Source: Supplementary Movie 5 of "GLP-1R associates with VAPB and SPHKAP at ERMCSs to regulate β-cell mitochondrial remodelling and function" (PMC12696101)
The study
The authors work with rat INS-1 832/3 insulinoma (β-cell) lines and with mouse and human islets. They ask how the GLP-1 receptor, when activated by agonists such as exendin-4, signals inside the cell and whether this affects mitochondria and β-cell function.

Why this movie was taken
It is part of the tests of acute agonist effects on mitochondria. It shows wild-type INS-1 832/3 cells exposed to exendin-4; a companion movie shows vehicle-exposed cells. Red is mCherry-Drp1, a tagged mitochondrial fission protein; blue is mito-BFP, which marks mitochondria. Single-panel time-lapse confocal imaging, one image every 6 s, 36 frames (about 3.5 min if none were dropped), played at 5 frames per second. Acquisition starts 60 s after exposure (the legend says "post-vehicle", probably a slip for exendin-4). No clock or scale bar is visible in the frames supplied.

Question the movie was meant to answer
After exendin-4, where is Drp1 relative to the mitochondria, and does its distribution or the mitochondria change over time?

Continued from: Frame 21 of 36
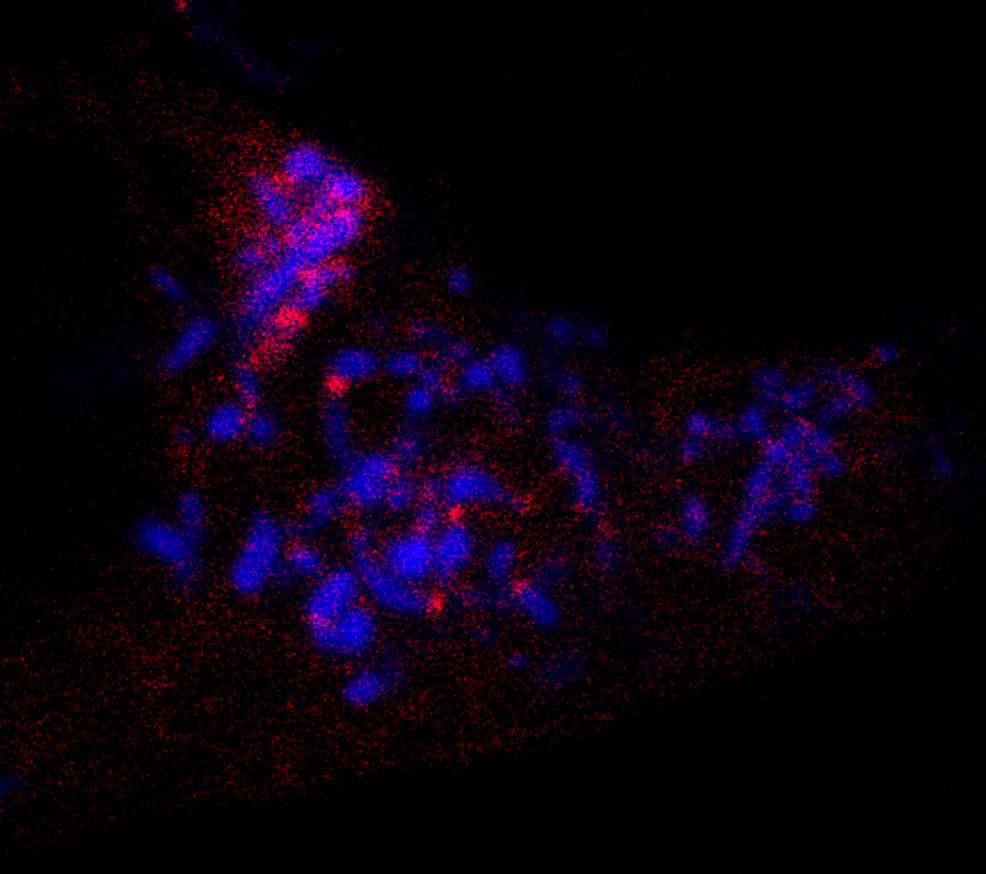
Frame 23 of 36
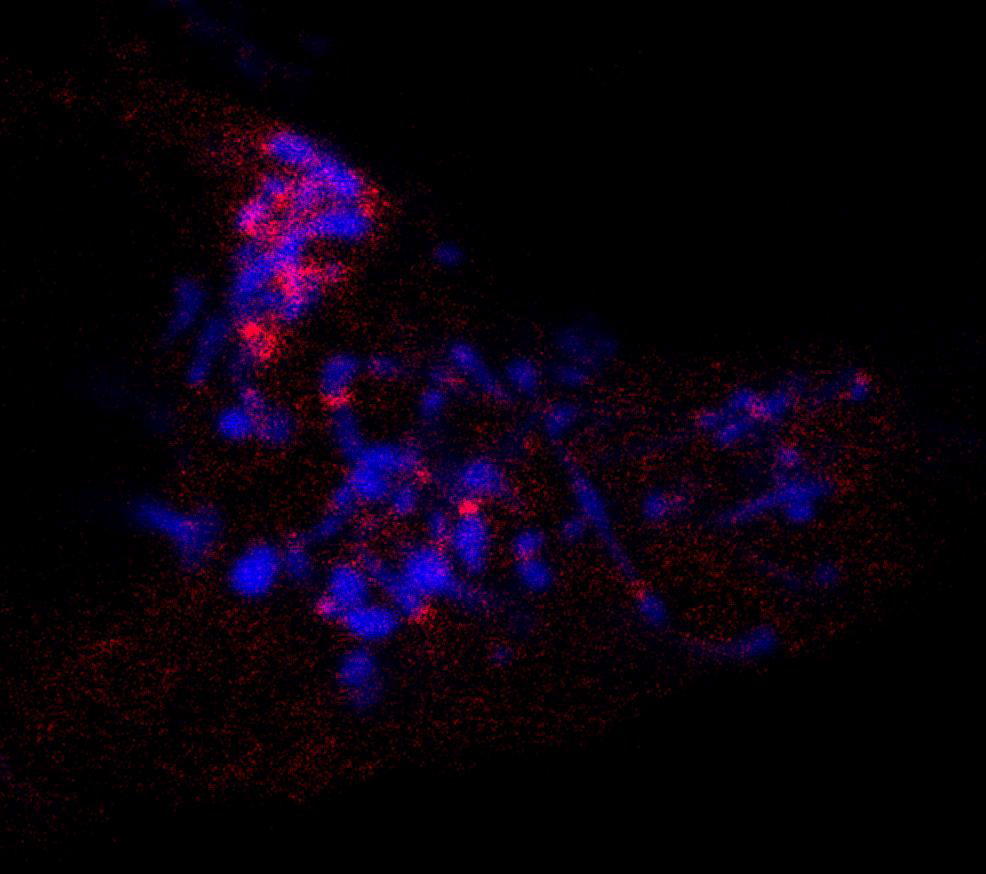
Drp1 holds at the long-occupied junction, and the junction still does not cut. The focus is brightest and most compact 6 s in, then spreads into a dimmer band across the neck while the upper piece rounds up and the lower strand stays aligned beneath it. Slow constriction, a tether or a partly disassembling ring would all fit. A second focus stays bright between two central mitochondria, which also do not clearly part.

At the base of the extension, the mitochondrion with the Drp1-marked neck is drawn out into a thin tubule. Its terminal bulb advances about three tubule widths in 12 s with Drp1 just behind it throughout, and the shaft between body and bulb thins as it lengthens. The earlier creep followed by this faster advance favours pulling over a chance tilt into focus. Kinesin-1 (KIF5B) extends such tubules along microtubules in other cells (PMC7478960) and probably does so here. Drp1 at the neck could prepare the bulb for release, since tubules under tension can be cut with Drp1's help (PMC10998583). A faint strand reaches another body beyond.

The branched-looking group in the extension separates into two clusters, so it was probably overlap. Drp1 at the dense cluster's lower tip now extends past bright mitochondria, possibly on a dim mitochondrion or another membrane. No cell-wide shift is evident.

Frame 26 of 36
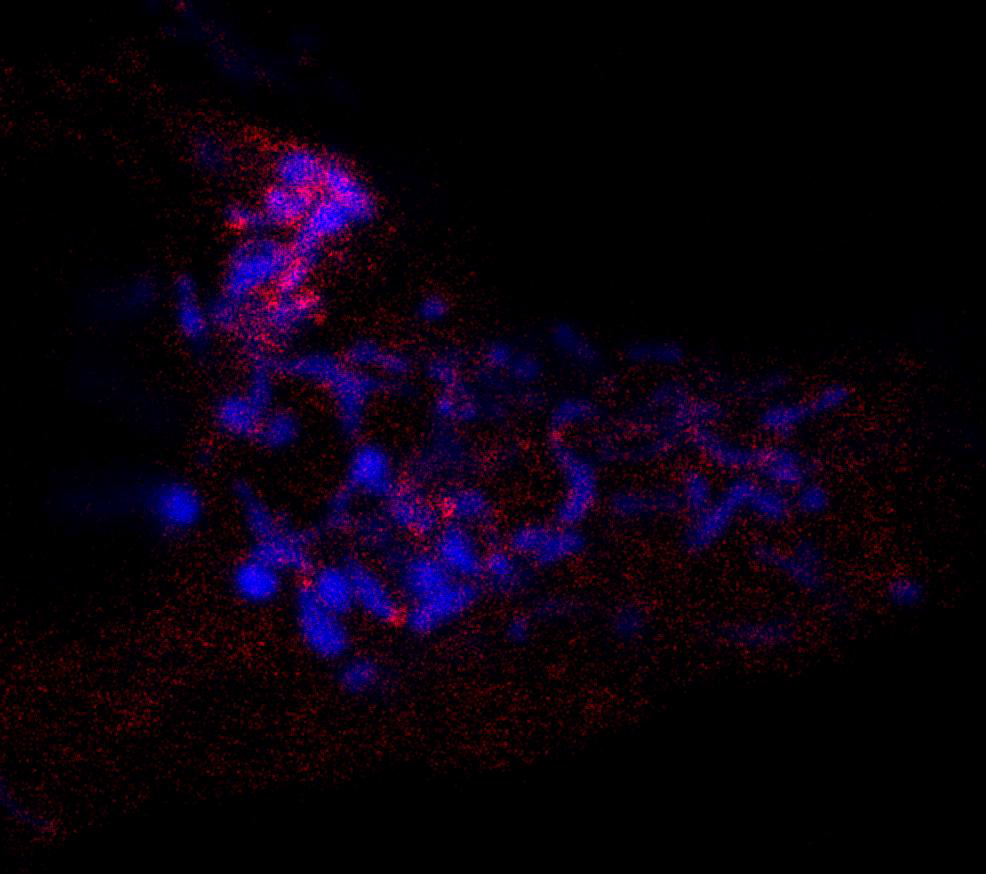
Drp1 leaves its longest-held junction, after about two minutes there, without a visible cut. The focus still bridges the neck after 6 s, then lies faintly to one side while the two pieces read as one curved tubule, and by the end it is gone. That fits an assembly that disassembled or slid off without completing fission, although an overlapping neighbour could hide a gap. The same tubule's lower end parts from a rounded body without an obvious Drp1 focus, so detachment or tilting explains that gap at least as well as fission.

The central pair behaves differently: its lower partner shifts away while Drp1 stays beside the upper one, fitting either scission or release of a tether.

In the extension, the drawn-out tubule loses its bulb and the Drp1 behind it within 6 s, and the body left behind becomes a shorter, thicker curve. Cutting at the Drp1-marked neck followed by recoil of the body would fit. So would retraction of the whole tubule, or focal drift, because no freed bulb can be identified. At the dense cluster's lower tip, compact Drp1 becomes diffuse, while a focus sharpens between lower mitochondria, indicating local turnover rather than a cell-wide shift.

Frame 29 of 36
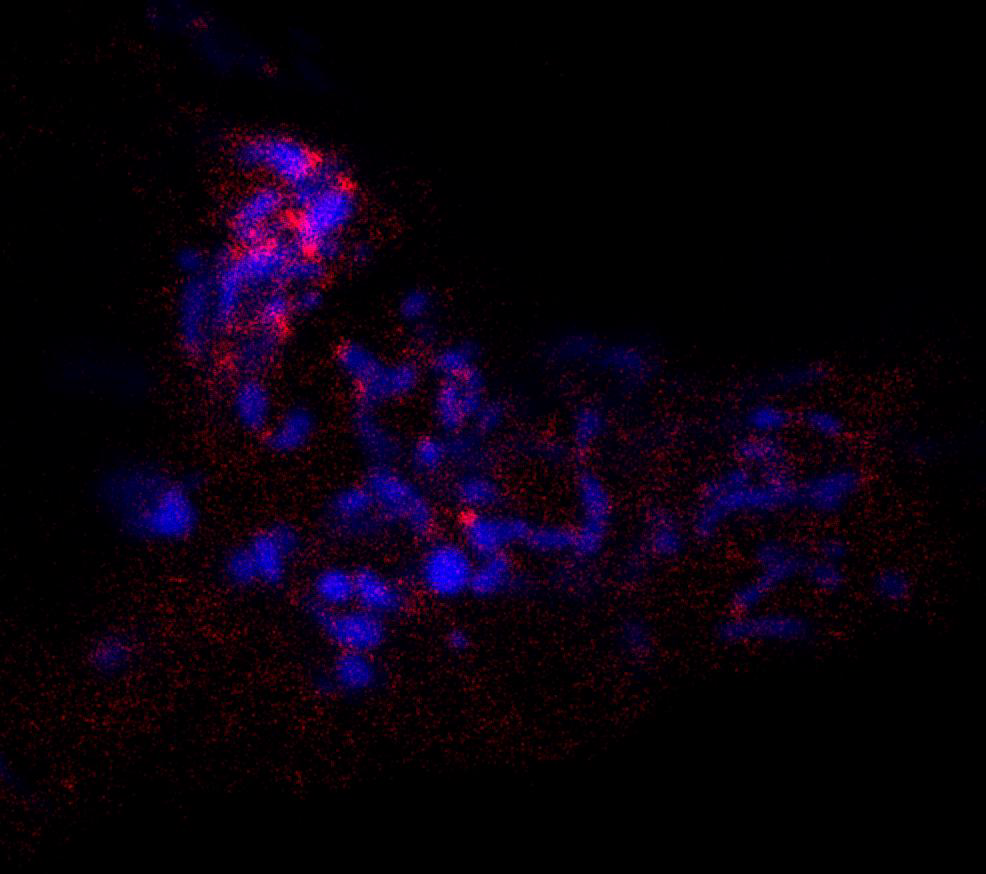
Drp1 weakens at two mitochondrial contacts as the partners there move apart, but this looks more like contacts releasing than tubules being cut. Near the lower cell edge, a focus sits between a rod and a larger clump for about 12 s, then loosens into a faint haze as the gap widens. Mito-BFP already drops steeply across that site while the focus is still compact, so the matrices were separate, or joined by too thin a neck to see, before Drp1 dispersed. An earlier division that left Drp1 on the new end would also fit. The neighbouring focus, linking that rod's group to a branched mitochondrion, fades over the same period and those groups also separate.

Below the dense cluster, a T-shaped mitochondrion loses its apparent link to the cluster and ends with Drp1 at the freed tip and its branch point. Drp1 left after scission is plausible, but the link may have been overlap.

The central focus, present since at least 108 s, instead persists and tightens at the end of a mitochondrion now aligned in a long chain, perhaps by fusion or contact.

Within the cluster, broad Drp1 resolves into several compact foci between mitochondria, suggesting local assembly or sharper focus. The cytosolic haze looks slightly sparser, but bleaching or focal drift could explain that, so cell-wide recruitment remains unproven.

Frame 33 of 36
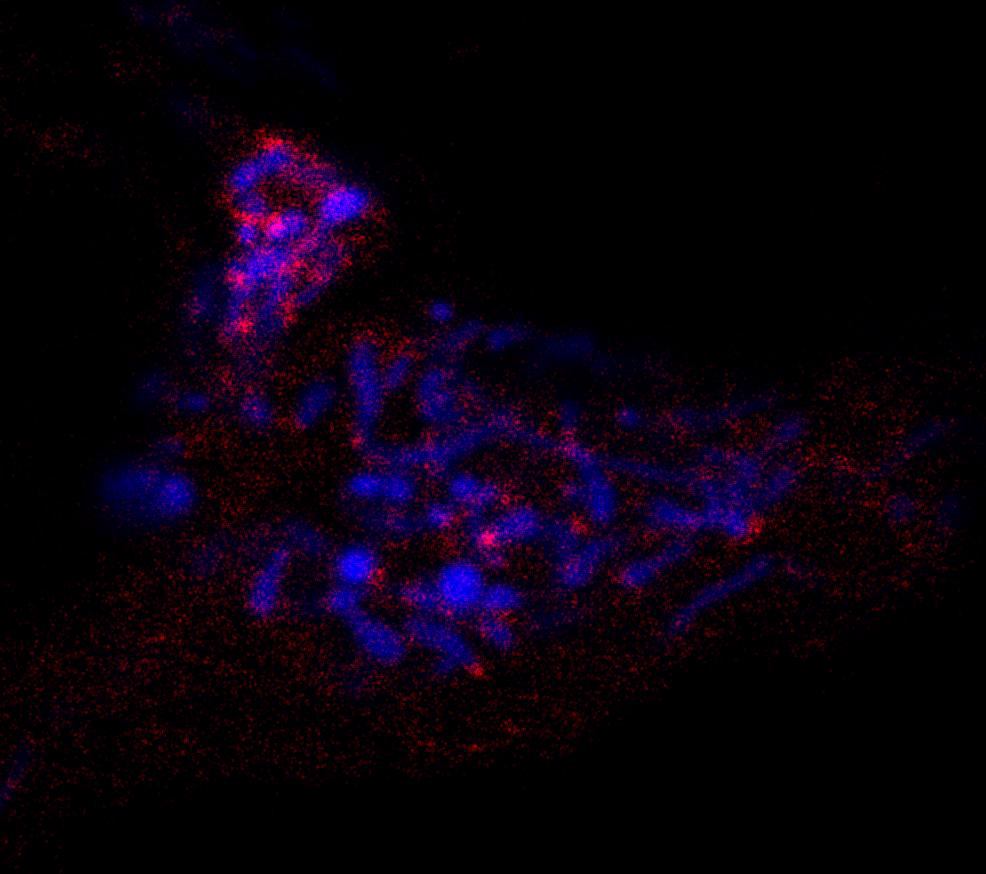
Drp1 stays on mitochondrial ends after the neighbouring connection is lost, so a focus here need not mark the place of separation. Near the lower edge, Drp1 that had dispersed as rod and clump parted is compact again within 6 s, on what is probably the rod's end facing the gap, and a focus remains at the rod's tip to the end of this interval. That weakens ring disassembly as the reason it faded; focal drift or reassembly fits better, and in U2OS cells Drp1 can also persist on ends after fission (PMC4755738). Rounded bodies nearby appear as rods over the same 6 s, which rotation or focal drift explains better than fusion.

The long central chain comes apart within about 12 s, leaving a short rod that swings free. Drp1 remains on the end opposite the lost link, dims, then becomes compact again, so I now favour contact over fusion for that chain.

The best fission candidate is a short pair below the dense cluster: the faint Drp1 between them fades and their gap then widens, although detachment would fit too. The T-shaped mitochondrion loses Drp1 at its branch point well before its arm looks separate, which weakens Drp1-driven cutting there.

In the extension, short pieces give way to longer, aligned strands, possibly through microtubule alignment, fusion or refocusing. Within the cluster, Drp1 foci rearrange around rounded mitochondria, and the cytosolic pool persists without clear cell-wide recruitment.

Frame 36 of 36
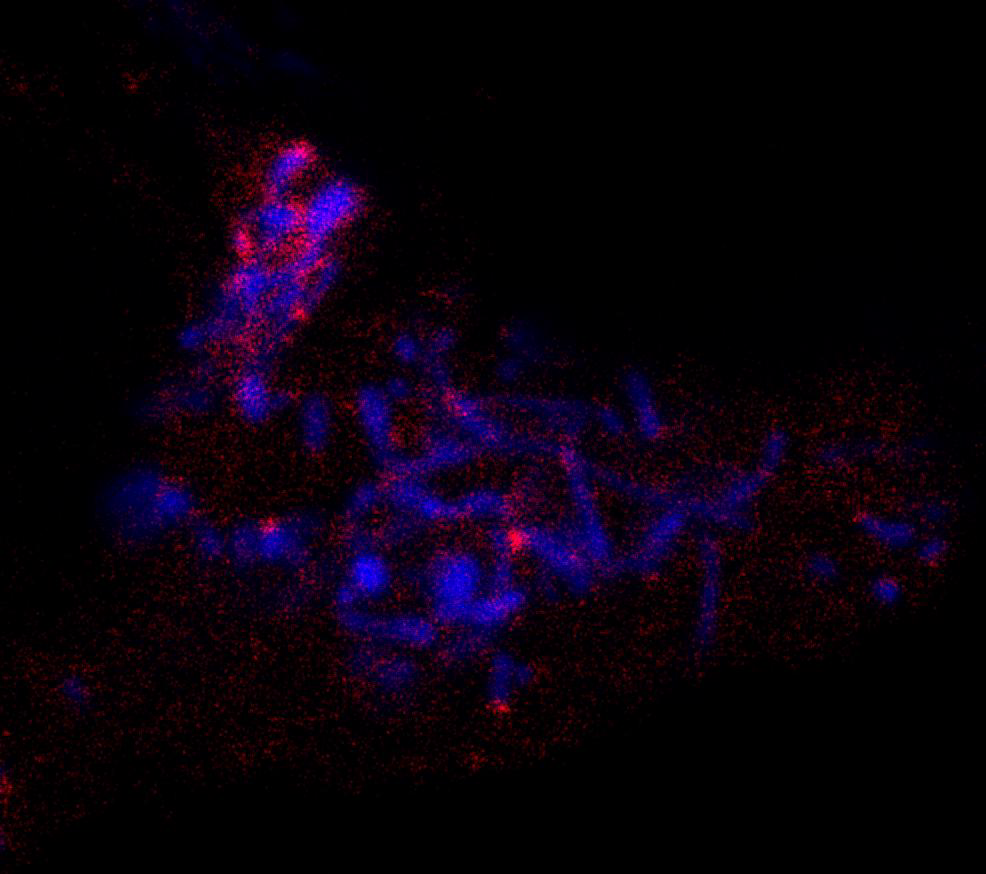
Drp1 ends the movie still sitting on mitochondrial ends and contacts while the organelles regroup, with no net move onto or off them. Outside the dense cluster, Drp1 over mitochondria is still about 2.3 times brighter than in the cytosol, close to the starting 2.2. In the cluster, Drp1 has fallen by 43% since the start, but mito-BFP there has fallen by 46%, so the cluster's mitochondria have left the section or thinned out rather than shed Drp1.

The central focus dims, then brightens again over 18 s on the same end of its rod, whose other end now meets a neighbouring tubule; it has lasted at least 100 s. Separate bodies above it line up into a curved strand, by contact or possibly fusion. At the cell's left flank, a rod becomes a sphere within 6 s and keeps its Drp1 spot, again favouring tilting over fission.

Near the lower edge, Drp1 marks a junction between a rod and a short end piece, then caps the far tip of a separate short rod. Scission is possible, but that rod may be a different body. In the extension, a bent mitochondrion gives way to several small ones, some Drp1-tipped, through division or arrival.

Long tubules persist, so no progressive fragmentation accompanies exendin-4 here. Whether the agonist slows fission needs many vehicle cells and quantification.

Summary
Β-cell mitochondria are remodelled by fusion, fission and transport. Drp1 moves from the cytosol onto the outer membrane, where its assemblies can constrict tubules. Exendin-4 raises cAMP, and in other cells PKA traps Drp1 in slowly recycling mitochondrial complexes that do not cut; elongation there was apparent within 30 min of raising cAMP, far longer than this movie (PMC3079583).

The cell starts, about 60 s after exposure, with loops, rods, spheres and strands, cytosolic Drp1, foci at ends and contacts, and a Drp1-rich mitochondrial cluster. Shapes change within 6-12 s throughout, but Drp1 can hold one site far longer. One junction keeps its focus from about 12 s to 138 s of movie time while its mitochondria swing and thin; the focus re-brightens at 120-126 s, then leaves by 150 s without a visible cut. A band near the lower edge lasts about a minute, and a central focus lasts from about 108 s to the end. Possible scissions occur near 102 s and 138 s, but focal drift, retraction or detachment could mimic them. By 210 s the cluster has narrowed, losing Drp1 and mito-BFP almost equally, the cytosolic signal is sparser, and long, aligned tubules lie among rods and spheres.

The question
Partly answered. Drp1 is both cytosolic and on or beside mitochondria, concentrated at ends, junctions and within the dense cluster (frames 1, 7, 18, 26, 36). Outside the cluster its mitochondrial-to-cytosolic ratio stays between about 2.0 and 2.4, so I see no sustained cell-wide recruitment or release. Total Drp1 signal falls by about 31% and mito-BFP by 22%, which bleaching or focal change could explain. Mitochondria reshape continuously without progressive fragmentation; longer strands in frame 36 hint at elongation, but alignment or refocusing could produce them. The best fission candidates (frames 15-18 and 23-24) remain unproven.

The companion vehicle cell, cut through its nucleus, also has moving tubules and rods. Its mitochondrial pattern changes about as much per 6 s (mean frame-to-frame correlation 0.86, against 0.82 here), and its Drp1 ratio also stays flat. Its Drp1 looks more like haze and a patchy coat than compact foci, but cell shape, section and expression differ. One cell of each kind, without a pre-agonist frame, cannot attribute anything here to exendin-4; that needs quantification over many cells.

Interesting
First, many foci persist at contacts or tips without cutting, one for about two minutes. They may be stalled assemblies, remnants of earlier division, or Drp1 at ER contacts. PKA-trapped Drp1 would look like this, but so would ordinary Drp1: in U2OS cells only 6% of bright puncta led to observed fission within 10 min (PMC4755738). The tag may also slow disassembly, as GFP does (PMC7479153). I am fairly confident of the longest-lived foci and less so of the others. Comparing focus lifetimes in agonist and vehicle cells, with Drp1 that PKA cannot phosphorylate, would test the PKA idea.

Second, Drp1 stays enriched around rounded mitochondria in one cluster. This could be a distinct mitochondrial pool, or Drp1 on neighbouring membranes such as peroxisomes. The enrichment is fairly certain; its cause is not, since thickness and overlap contribute. Volumetric imaging of endogenous Drp1 with ER and peroxisome markers would test this.

Third, a mitochondrion with Drp1 in its neck is drawn into the extension from about 108 to 132 s as a thinning tubule with a terminal bulb. Six seconds later bulb and neck Drp1 are gone and the body has thickened. Motor pulling followed by scission or retraction is possible; Drp1-dependent cutting of tubules under tension is known in other cells (PMC10998583). This is one event, and focal drift could contribute. Microtubule labelling, nocodazole and kinesin inhibition would test it.

